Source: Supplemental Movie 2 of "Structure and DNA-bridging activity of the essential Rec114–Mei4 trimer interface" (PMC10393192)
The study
The authors examine the structure and DNA binding of the minimal trimerization and DNA-binding domain (RM-TDB) of budding yeast Rec114 and Mei4, proteins needed for meiotic DNA breaks. This is purified protein with DNA; there are no cells.

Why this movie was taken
It is a single-molecule experiment combining optical traps with scanning confocal imaging. The four large bright discs are 4.89-µm streptavidin-coated beads held in traps. Biotinylated phage λ-DNA forms tethers between beads: more than one for the top pair, a single one for the bottom pair. Other λ-DNA molecules are attached to one bead only ("dangling") and are subject to flow. The beads are in a channel with 20 nM RM-TDB, part of it labelled with LD650; DNA is stained with SYTOX Orange. The colour key is not stated; blue/cyan is probably DNA and yellow probably protein. Printed clock 00:00 to 01:03, probably min:s; 10 frames. Scale bar 2 µm.

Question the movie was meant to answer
What happens to the tethered and dangling DNA, and where is protein signal seen, while RM-TDB is present?

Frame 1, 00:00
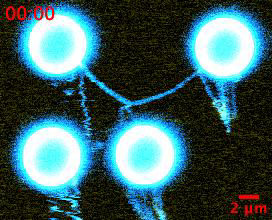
The system is λ-DNA in its first contact with a purified DNA-binding module. RM-TDB is the minimal complex in which two Rec114 chains and one Mei4 chain assemble into a trimer. If one trimer can touch more than one duplex, it could hold separate DNAs together or fold one molecule onto itself; the experiment asks which. In other work, full-length Rec114–Mei4 and Mer2 form DNA-dependent condensates, proposed to recruit the other break proteins (PMC13233820). Tethers have fixed ends, whereas dangling molecules can fold freely against the drag of flow.

RM-TDB has probably already begun to gather DNA. Below the far bead of the multi-tether pair, several dangling DNAs, one rooted beside the tether, converge toward a common tip. The protein-rich stretch covers about the last 3 µm, where they lie together, and not the parts still apart, as expected if bridging and loading go together. A fluctuating bundle in flow could help bring them into contact.

The tethers show no protein above the faint bleed of DNA signal. The multi-DNA tether bows downstream because λ-DNA (about 16 µm) is longer than its gap, with a sharp kink near one bead of the single-tether pair. Faint strands branch there; they may be the single tether caught on it, since that tether is barely resolved elsewhere, although simple crossing could look similar. The solution speckle is in the protein channel and probably includes free RM-TDB.

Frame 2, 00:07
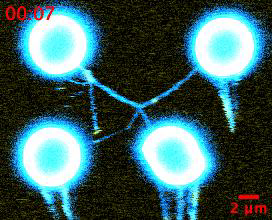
RM-TDB is probably starting to pair a dangling DNA with the multi-DNA tether. Beside the near upper bead, a strand that hung close to the bead now leaves the tether about 1.5 µm along it. The tether between bead and fork has gained a dense protein signal that was absent 7 s earlier and stops at the fork, as expected if RM-TDB loads where two duplexes lie together. The strand's free part (about 5 µm) stays protein-poor except for a small spot at its tip. A second protein patch sits on the other arm, about 1.5 µm from the kink, with no visible dangling partner; it may be a local bridge among the tether's own DNAs.

The two tethers also seem joined, and the junction appears to carry force. As the trap carries one bead of the single-tether pair away from its partner (it was moving during the scan), the kink shifts the same way by about 0.9 µm and its arms straighten. Two strands leave it, one to each lower bead, so the single tether is held upstream of where flow should bow it. That favours contact over optical crossing, but there is no recognisable protein at the kink, so looping or entanglement is as plausible as bridging.

The dangling DNAs on the far upper bead narrow into one protein-rich bundle of similar length, suggesting side-by-side bridging more than shortening.

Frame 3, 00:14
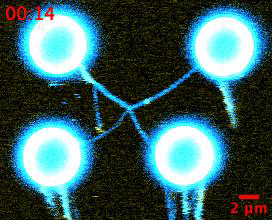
The contact between the two tethers persists, and its position now seems to be set by balanced pulls from several arms. The single tether still rises upstream from both beads to meet the multi-DNA tether, so something holds it against flow: RM-TDB bridges or entanglement, with no protein accumulation at the contact to decide. With the moved bead now round, so no longer travelling fast, the junction has shifted about 1 µm away from it. The arm to that bead lengthens while the other shortens and smooths, as if DNA slipped through the contact or slack was redistributed. This weakens the earlier claim that the junction follows the bead under load. The small protein patch on the multi-DNA tether moves with the junction, so that DNA appears to shift too.

Pairing of the dangling DNA with the near arm advances only slightly, by about 0.4 µm. The protein-coated stretch behind the fork keeps the same density and still ends there, while the free part remains uncoated apart from its tip spot, which has persisted and so is not random noise.

RM-TDB keeps loading onto the far bundle: its protein signal rises by about a quarter while its DNA signal hardly changes. It is also about 0.5 µm shorter, possibly the start of folding, though flow fluctuation could explain that much.

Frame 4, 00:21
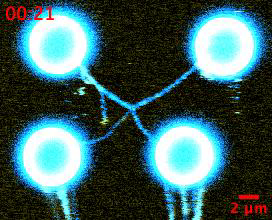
The dense bundle on the far upper bead has probably collapsed upstream. About 5 µm of protein-rich DNA has gone from below the bead within 7 s, and new protein and DNA signal about 2 µm long lies along the bead's rim, reaching the point where the tether is attached. Bridges along DNAs that already lay side by side could fold them against the flow, and a strand rooted beside the tether would draw the mass that way. Detachment and loss of some DNA cannot be excluded. The short streaks left below the bead are a sparse, fluctuating strand, too faint to be the whole bundle.

RM-TDB is probably also zipping the other dangling DNA onto the near arm of the multi-DNA tether. The branch point has moved about 1 µm toward the junction, the free part has shortened from roughly 4.5 to 3 µm, and the protein coat has lengthened with the fork. Each new bridge would bring the next stretches together, letting pairing advance against flow; sliding of the contact, or folding of the free end, could contribute. The tip spot persists. Beside the same bead a small protein-bearing patch appears, probably another short strand.

The junction between the tethers hardly moves, so this contact is holding. The protein patch beside it has dispersed, so that local accumulation was transient or has spread out.

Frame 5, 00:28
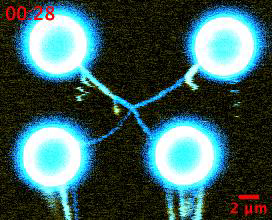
The DNA that collapsed onto the far upper bead has probably reappeared beside the tether. A short, thick, protein-rich strand lies along the first 1.5 to 2 µm of the far arm before hooking away downstream. Its protein signal roughly matches what vanished from the dangling bundle, and it starts where the displaced mass lay on the bead's rim. The same DNAs are therefore probably now folded to about 3 µm and beginning to contact the tether, though a different strand is possible. The arm beyond it remains uncoated.

RM-TDB continues to zip the other dangling DNA onto the near arm. The branch point has advanced about 1.4 µm toward the junction, while the free part has shortened from roughly 3 to just over 1 µm. The protein coat follows the fork at about the density it had from the start and stops there, as progressive loading predicts; a sliding contact alone would not lay down a lengthening coat. SYTOX does not rise clearly behind the fork, so the added DNA is inferred from the vanishing tail; protein may be displacing dye. The tip spot holds about a third more protein, so folding may also be feeding it.

The patch beside the near bead now resembles a short strand flapping in flow. The junction between tethers still holds.

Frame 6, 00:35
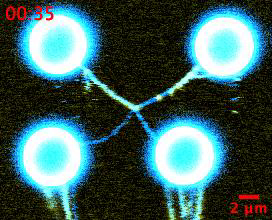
RM-TDB has probably finished zipping the dangling DNA onto one arm of the multi-DNA tether. Its free tail is gone, and the paler, probably protein-rich stretch has advanced about 2.3 µm to the junction. That exceeds the visible tail (just over 1 µm), so DNA folded in the terminal spot may have paid out, or RM-TDB may also have loaded onto the tether itself. The bright junction may now contain that spot.

The capture suspected at the far upper bead is now well supported: its hooked strand lies along the other arm, making about 3 µm of it thick and pale. This strand looks less compacted than the last note suggested. A separate bright spot nearer the junction may be a new RM-TDB cluster or the strand's tip.

The arms to the lower beads and the gaps beside that spot remain protein-poor, suggesting that RM-TDB accumulates best where additional DNA lies alongside. The junction still holds.

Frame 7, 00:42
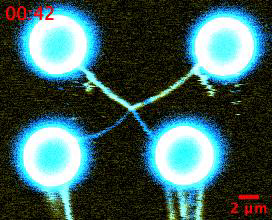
The captured strand on the far arm has probably swung off again, while RM-TDB has spread along most of that arm. Near the far upper bead the protein on the tether falls to about half its previous density, and a ragged, protein-rich strand about 2 to 2.5 µm long now hangs free below. The protein it carries roughly equals what the tether lost there, so the same DNA has probably detached except at its root; contact made by bridges can evidently be undone by flow. A different strand arriving at the same moment is possible but less economical.

The coat did not leave with it. From the far bead it has lengthened from about 3.5 to over 5 µm, absorbing the separate spot's earlier position, and a short coated segment has appeared beside the junction, leaving a gap of under 1 µm. Its density matches the near arm's. Bridges among the tether's own DNAs, growing from both ends, would explain coating without a visible partner; a thin part of the captured strand could also have stayed behind.

The single-tether arms show no more protein than at the start in the same solution, strengthening the case that RM-TDB accumulates where duplexes can be bridged, although tension could contribute. The junction holds, shifting only about 0.5 µm.

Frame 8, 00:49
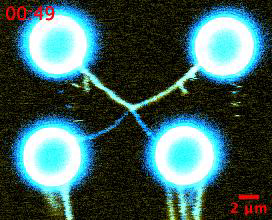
RM-TDB has probably recaptured the strand that swung free from the far arm of the multi-DNA tether. The DNA that hung below the far upper bead (2 to 2.7 µm) has gone from there, and a fork now stands about 2 µm along the tether with only about 1 µm still loose. The tether behind the fork is thicker, and its protein has returned to nearly the density seen when the strand first lay there. The gain on the tether matches the loss from the free strand, so this is probably one DNA that detached and re-attached. Re-pairing from the root outward would give such a fork, although a fold laid against the tether in one movement could look the same at 7-s intervals. The strand's total length, about 3 µm, is far below λ-DNA's 16 µm, consistent with the earlier folding of the bundle by protein, though broken DNA is possible.

Ahead of the fork the arm keeps its thinner coat, at about the same density as the near arm, so both may be approaching a similar local saturation. The protein-poor gap near the junction has narrowed and partly filled. The junction barely moves and the single-tether arms remain protein-poor.

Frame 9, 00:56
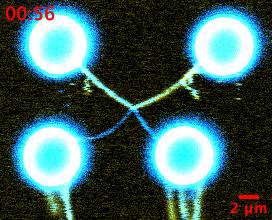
Pairing of the recaptured DNA with the far arm seems to have stalled, and part of it may have come loose. The fork stays about 2 µm from the far upper bead while its free tail has grown from about 1 to nearly 2 µm. Between bead and fork, a ragged, RM-TDB-rich mass now bulges from the tether where the DNAs lay closely together. Bridges there may have let go while those at the fork held, or folded DNA may have paid out under flow. Protein in this region has not fallen but risen slightly, so the DNA rearranged without losing its coat; a further dangling DNA could also have arrived.

Beyond the fork, RM-TDB appears more continuous: the remaining protein-poor stretch near the junction has filled, and the whole arm is now coated. Bridging among the tether's own DNAs would explain this without fork advance. As protein accumulates, SYTOX along this part of the arm has dropped below its level before coating, while it has not dropped on the single-tether arms. That argues against bleaching and suggests that bound RM-TDB, or the packing it causes, excludes dye. The junction holds and the single-tether arms stay protein-poor, so RM-TDB still favours places where several duplexes can lie together.

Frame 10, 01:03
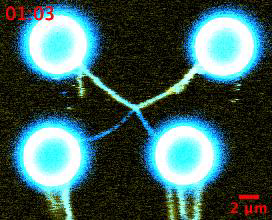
RM-TDB has probably recaptured the loose DNA on the far arm of the multi-DNA tether. The nearly 2 µm tail and the ragged mass are gone, and a compact swelling about 1.5 µm long now sits roughly 2.5 µm from the bead, just beyond the old fork, with its most protein-rich edge toward the junction. The tail has therefore probably been laid down and partly folded into a protein-rich clump, resembling the first strand's bright tip. The last note's stall and loosening were at most brief, although a tail pressed against the tether by flow could look similar.

Capture is not inevitable: beside the other upper bead, a pale strand about 2 µm long still hangs free, and several bundles below the lower beads remain separate.

The junction has held against flow since the early frames. The single-tether arms remain protein-poor while both multi-DNA arms are coated, supporting RM-TDB accumulation where duplexes can be bridged, though these arms also contain more DNA and may differ in tension.

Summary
RM-TDB, the trimeric DNA-binding module of Rec114–Mei4, gathers loose DNA and coats places where duplexes can lie together, as expected of a bridging protein. At 00:00 it is already on converging dangling DNAs at the far upper bead. By 00:07 the single tether is held against the multi-DNA tether, upstream of where flow should bow it; that junction persists to 01:03. From 00:07 to 00:35 a dangling DNA ending in a protein spot merges with the near arm of the multi-DNA tether: its fork advances, its tail shortens, and a protein coat of nearly constant density follows the fork. At 00:21 the dense far bundle vanishes from below its bead, and at 00:28 a short, thick strand with similar protein lies by the tether, probably the same DNA folded. It pairs with the far arm (00:35), swings off (00:42), returns (00:49), loosens (00:56) and is compact against the tether by 01:03, while the rest of that arm becomes coated. Local bridges that form, release and re-form would explain zipping, folding and reversibility. The single-tether arms stay protein-poor throughout.

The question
Dangling DNAs gather into bundles; one zips onto the tether, and a bundle probably collapses and then joins it. Bundles below the lower beads stay separate but gain protein several-fold from 00:07 to 01:03. Protein appears first on converged dangling DNA (00:00), then on the near arm behind the fork, at a tip and in one patch (00:07), and along both multi-DNA arms by 00:42–00:56, with none above background on the single tether. The two tethers stay joined from 00:07, but without protein at the contact at first, so entanglement may do this. The movie answers partly: capture and uneven protein loading are clear, but bridging as the cause is inferred. The colour key is unstated and no protein-free control is shown.

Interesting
1. RM-TDB may need a partner duplex more than it needs DNA. One single-tether arm gives about 80% of the SYTOX signal of the far multi-DNA arm before coating, yet stays uncoated while the latter gains at least several times more protein. In another movie of this study a slack tether also stays uncoated for over a minute under similar solution signal. Moderately sure; tension and dye response differ. Test: LD650 on one versus two parallel DNAs at matched force, and with bridging-defective mutants.

2. SYTOX falls by about a third along the thin part of the far arm as it becomes coated, and by nearly half in the bundles of one lower bead, but not on single-tether arms. Bound RM-TDB may exclude the dye, so DNA brightness would underestimate captured DNA. Moderate confidence; DNA could also move out of these regions. Test: repeat with a groove-binding dye or covalently labelled DNA.

3. A free end may be where folding starts, because it is under least tension. Here a tip spot precedes protein on the rest of its strand's free part. In another movie of this study, a spot below a single bead gains protein about fourfold while rising from 5.7 to 3.5 µm from the bead in about 70 s. Moderate confidence that protein gathers at tips; end binding is an alternative. Test: vary flow, or block the end, while watching both channels.

